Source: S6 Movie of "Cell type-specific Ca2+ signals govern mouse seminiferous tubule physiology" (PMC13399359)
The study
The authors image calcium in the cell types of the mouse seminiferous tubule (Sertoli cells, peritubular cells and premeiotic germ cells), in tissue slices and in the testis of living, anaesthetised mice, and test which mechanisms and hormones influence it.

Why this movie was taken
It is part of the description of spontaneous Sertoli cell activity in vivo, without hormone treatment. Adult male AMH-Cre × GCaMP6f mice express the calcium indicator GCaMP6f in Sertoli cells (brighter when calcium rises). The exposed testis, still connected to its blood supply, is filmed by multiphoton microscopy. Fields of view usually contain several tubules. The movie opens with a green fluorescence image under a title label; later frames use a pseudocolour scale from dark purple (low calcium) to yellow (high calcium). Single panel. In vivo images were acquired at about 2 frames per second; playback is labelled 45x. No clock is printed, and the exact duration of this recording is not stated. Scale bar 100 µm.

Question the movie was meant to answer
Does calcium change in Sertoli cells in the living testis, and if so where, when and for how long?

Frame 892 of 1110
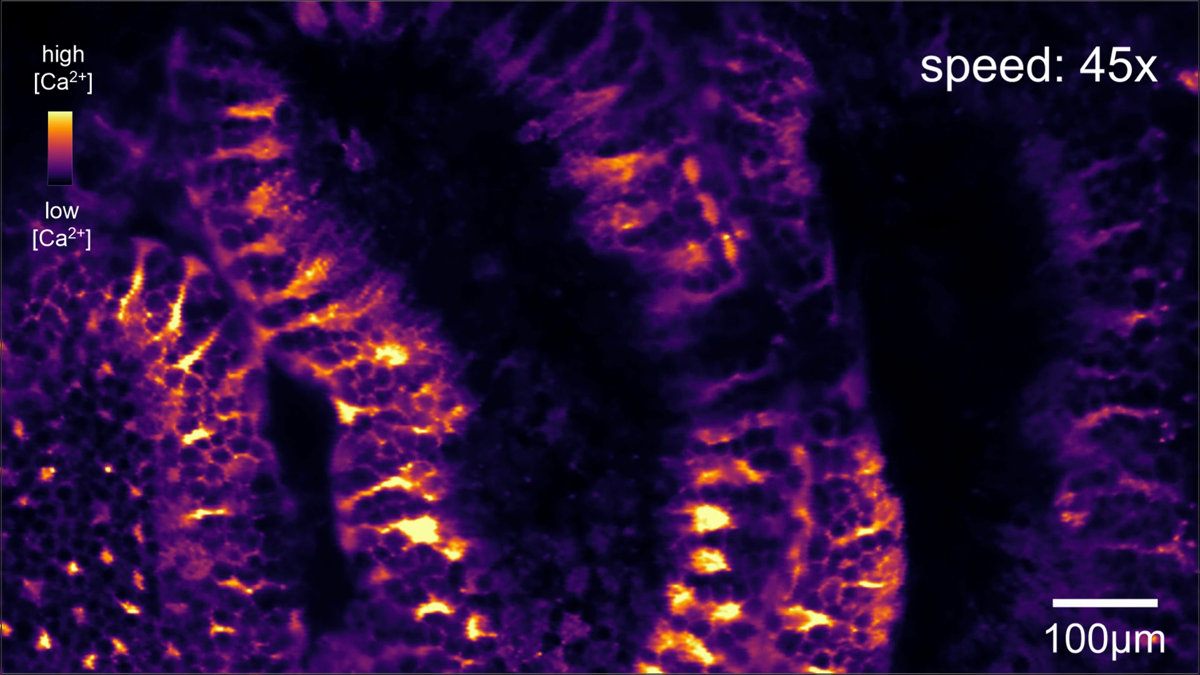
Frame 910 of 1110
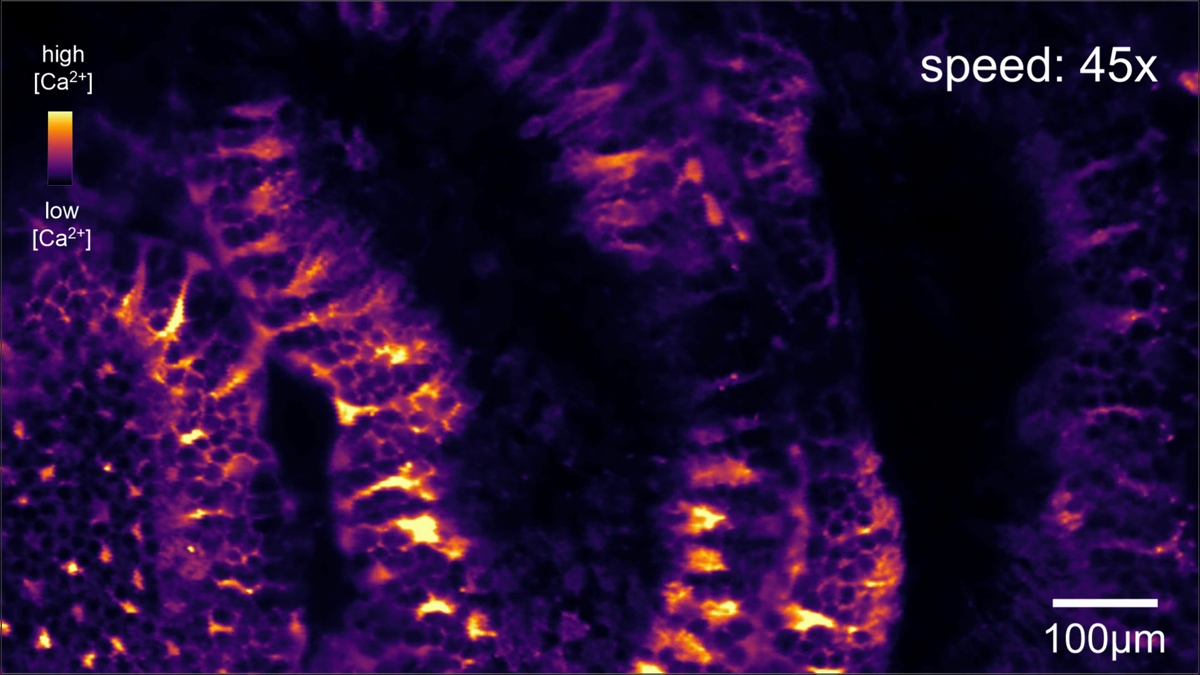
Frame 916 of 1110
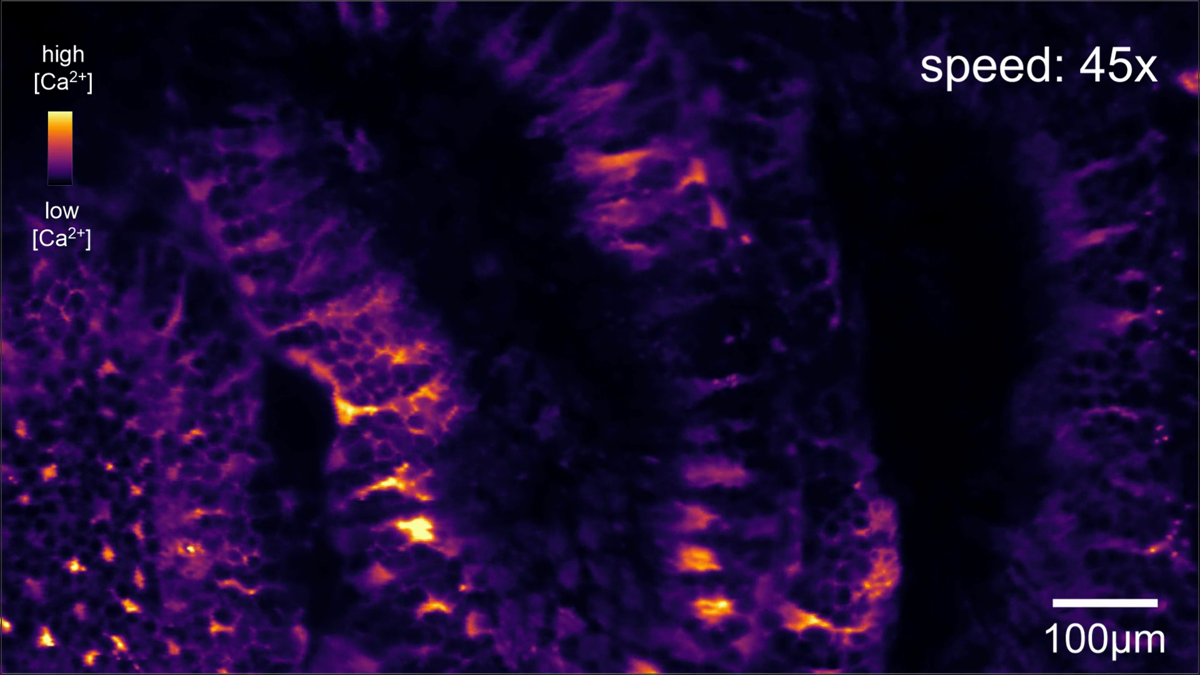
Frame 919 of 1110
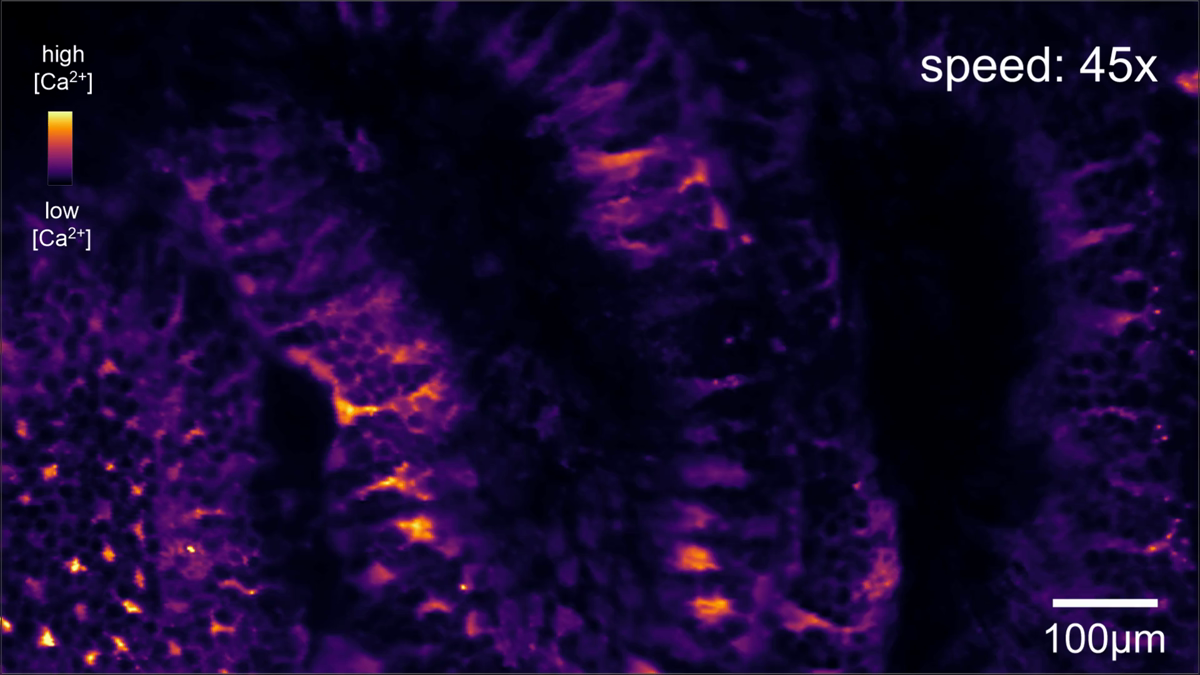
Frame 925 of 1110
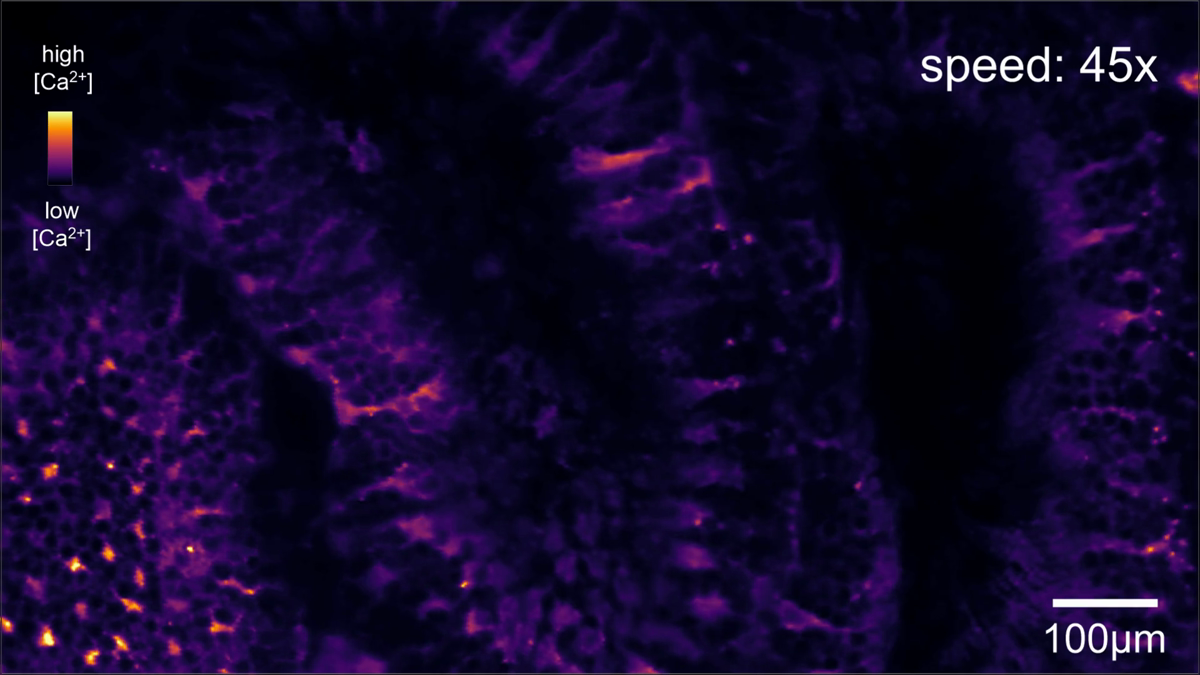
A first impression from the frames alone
A zone of falling Sertoli GCaMP6f signal expands across tubule boundaries. Seen: at 886 only the upper contact zone is weaker. At 892 a dark block spans both touching walls. By 910-919 the loss includes the first branched cell and the opposite wall of the middle tubule, and by 925 nearly all columns are dim. Many outlines persist while fading. Known: gap junctions couple Sertoli cells within an epithelium but cannot cross two basement membranes and the peritubular layers. Inference: an outward-moving off-signal shared by tubules could reflect a diffusible, vascular, oxygen-related or mechanical cue. A tilted shift in depth is the main rival, since the walls slide and other detail comes into focus at the same time.

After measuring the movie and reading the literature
Sertoli calcium loss starts locally in touching tubules
In one recording of a living mouse testis, a long-lasting calcium rise in Sertoli cells switched off first in a patch of one tubule, then in the facing wall of its neighbour, and the dark patch grew along both walls before most other active cells shut off almost together.

What could not be tested, or went against the idea, comes first. There is no red marker, depth series, vessel label or second recording of this kind. The spreading loss is seen in one of two shut-offs. The test of whether the tubule border matters came out, if anything, against a shared front.

What is seen is real. Sertoli cells of several tubules hold raised calcium for minutes. From about frame 855 a patch in the facing wall of the right tubule fades; the opposing wall of the middle tubule holds until about 881 and is dark by 895-901. The dark stretch grows along the right wall from 57 to about 284 um by 907 and along the middle wall from 887. Structure stays in place while signal falls (0.95 and 0.80 at zero shift) and the lower left tubule stays constant, so the early loss is not focus or laser power.

The first reader's 'expands to the rest' needs narrowing. By frame 909, 267 of 821 blocks had passed half-loss: 124 in the dark zone, others in a separate top-left patch and in a far wall where timing is unreliable. Another 518 fell between 911 and 925, nearly together. The wall next to the dark zone was among the last. Tissue slid by up to 8 um then, so focus may contribute to that late phase.

Does one signal cross the border? Two facing patches darkening within about 20 frames suggest it. But the right tubule leads in 29 of 31 rows, and at equal offset along the wall, cross-border pairs differ more than same-tubule pairs at all five offsets (11.9 against 5.9 frames at 38 um). Cross pairs are also farther apart, so the test is not decisive. The match of profiles is equalled by 2 of 30 random shifts. A shared local cue, separate spread in each tubule, or a common change with local sensitivity all remain open.

I first read the reversed order in event 1 (last on, first off; rho -0.57) as a shrinking territory. Event 2 has the opposite sign (+0.35), so this does not hold as a rule. One further count: none of 124 early dark-zone blocks came back in event 2, against 300 of 554 late blocks; why is unknown.

The paper already reports cross-tubule synchrony, cites this movie and proposes local conditions, adding endocrine control. Figures 4-8 and S2-S4 show no order or spread of the shut-off. What is left as new is that order, in one event. Arrival maps across the authors' other persistent recordings would settle whether it recurs.

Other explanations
Separate spread inside each tubule (gap junctions) with partly coincident position: about 25%. For: 11-20 frame lag, right tubule first in 29/31 rows, cross-border pairs less alike when matched along the wall. Against: two adjacent starts would be a coincidence.
Common systemic or endocrine change with local differences in sensitivity: about 20%. For: 518 of 821 blocks fall within 911-925; second shut-off almost simultaneous. Against: the local start.
Focus or tilt: about 8% as main cause. Rejected for 853-907; may add to the late collapse (8 um displacement, lumen structure 0.50). Against it there: lower right wall structure still 0.86 at 949; second shut-off 0.93-0.95 in the lower facing walls but only 0.77 in the upper middle wall.
Registration artefact, bleaching, laser or display: about 5%. The 861-863 jump affects mainly the far right wall; zone R falls before and after it; lower left tubule constant.
Vascular, oxygen or mechanical cue: sub-forms of the local cue, not tested. Persistent activity also occurs in isolated tubules (19.2% of 99), so blood flow is not needed for the elevation itself. Tubules can move passively when neighbours contract.

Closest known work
PMC13399359 (opened; nearest): same movie, cross-tubule synchrony and its dependence on distance already reported and already attributed to local conditions. Left as new: only the order of the shut-off - local start, growth along both facing walls, then near-common fall - in one event.
PMC7840184 (passages opened): same group, in vivo peritubular calcium and contraction, passive movement of neighbours, local ATP puffs near neighbouring tubules; other cell type, faster.
PMC2964321 (passages opened): testicular vasomotion affecting interstitial fluid; no Sertoli calcium.
PMC5640625 (opening of abstract only): astrocyte calcium waves by gap junction and diffusing ATP; a rise, other tissue.

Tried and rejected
Order reversal (last on, first off) as a general rule: rejected, 1 of 2 events, opposite sign in the second. In event 1 it also weakens to -0.38 without the dark zone and -0.13 in the upper middle wall. 'The border adds no delay': withdrawn; my first distance comparison mixed along-wall and across-wall pairs, and in event 2 onset cross pairs already differed more (8.8 v 5.0 at 47-85 um; 7.5 v 5.0 at 85-123 um). Single radial front: rho 0.34. Opposite walls of the middle tubule: timing profiles anticorrelated (-0.48), so the tubule is not one unit either. Starting brightness as cause of order: rho -0.09. Other order correlations: on1/on2 -0.22, off1/off2 +0.55, off1/on2 +0.51. Bright puncta as focus marker: too variable. First registration script failed, rewritten.

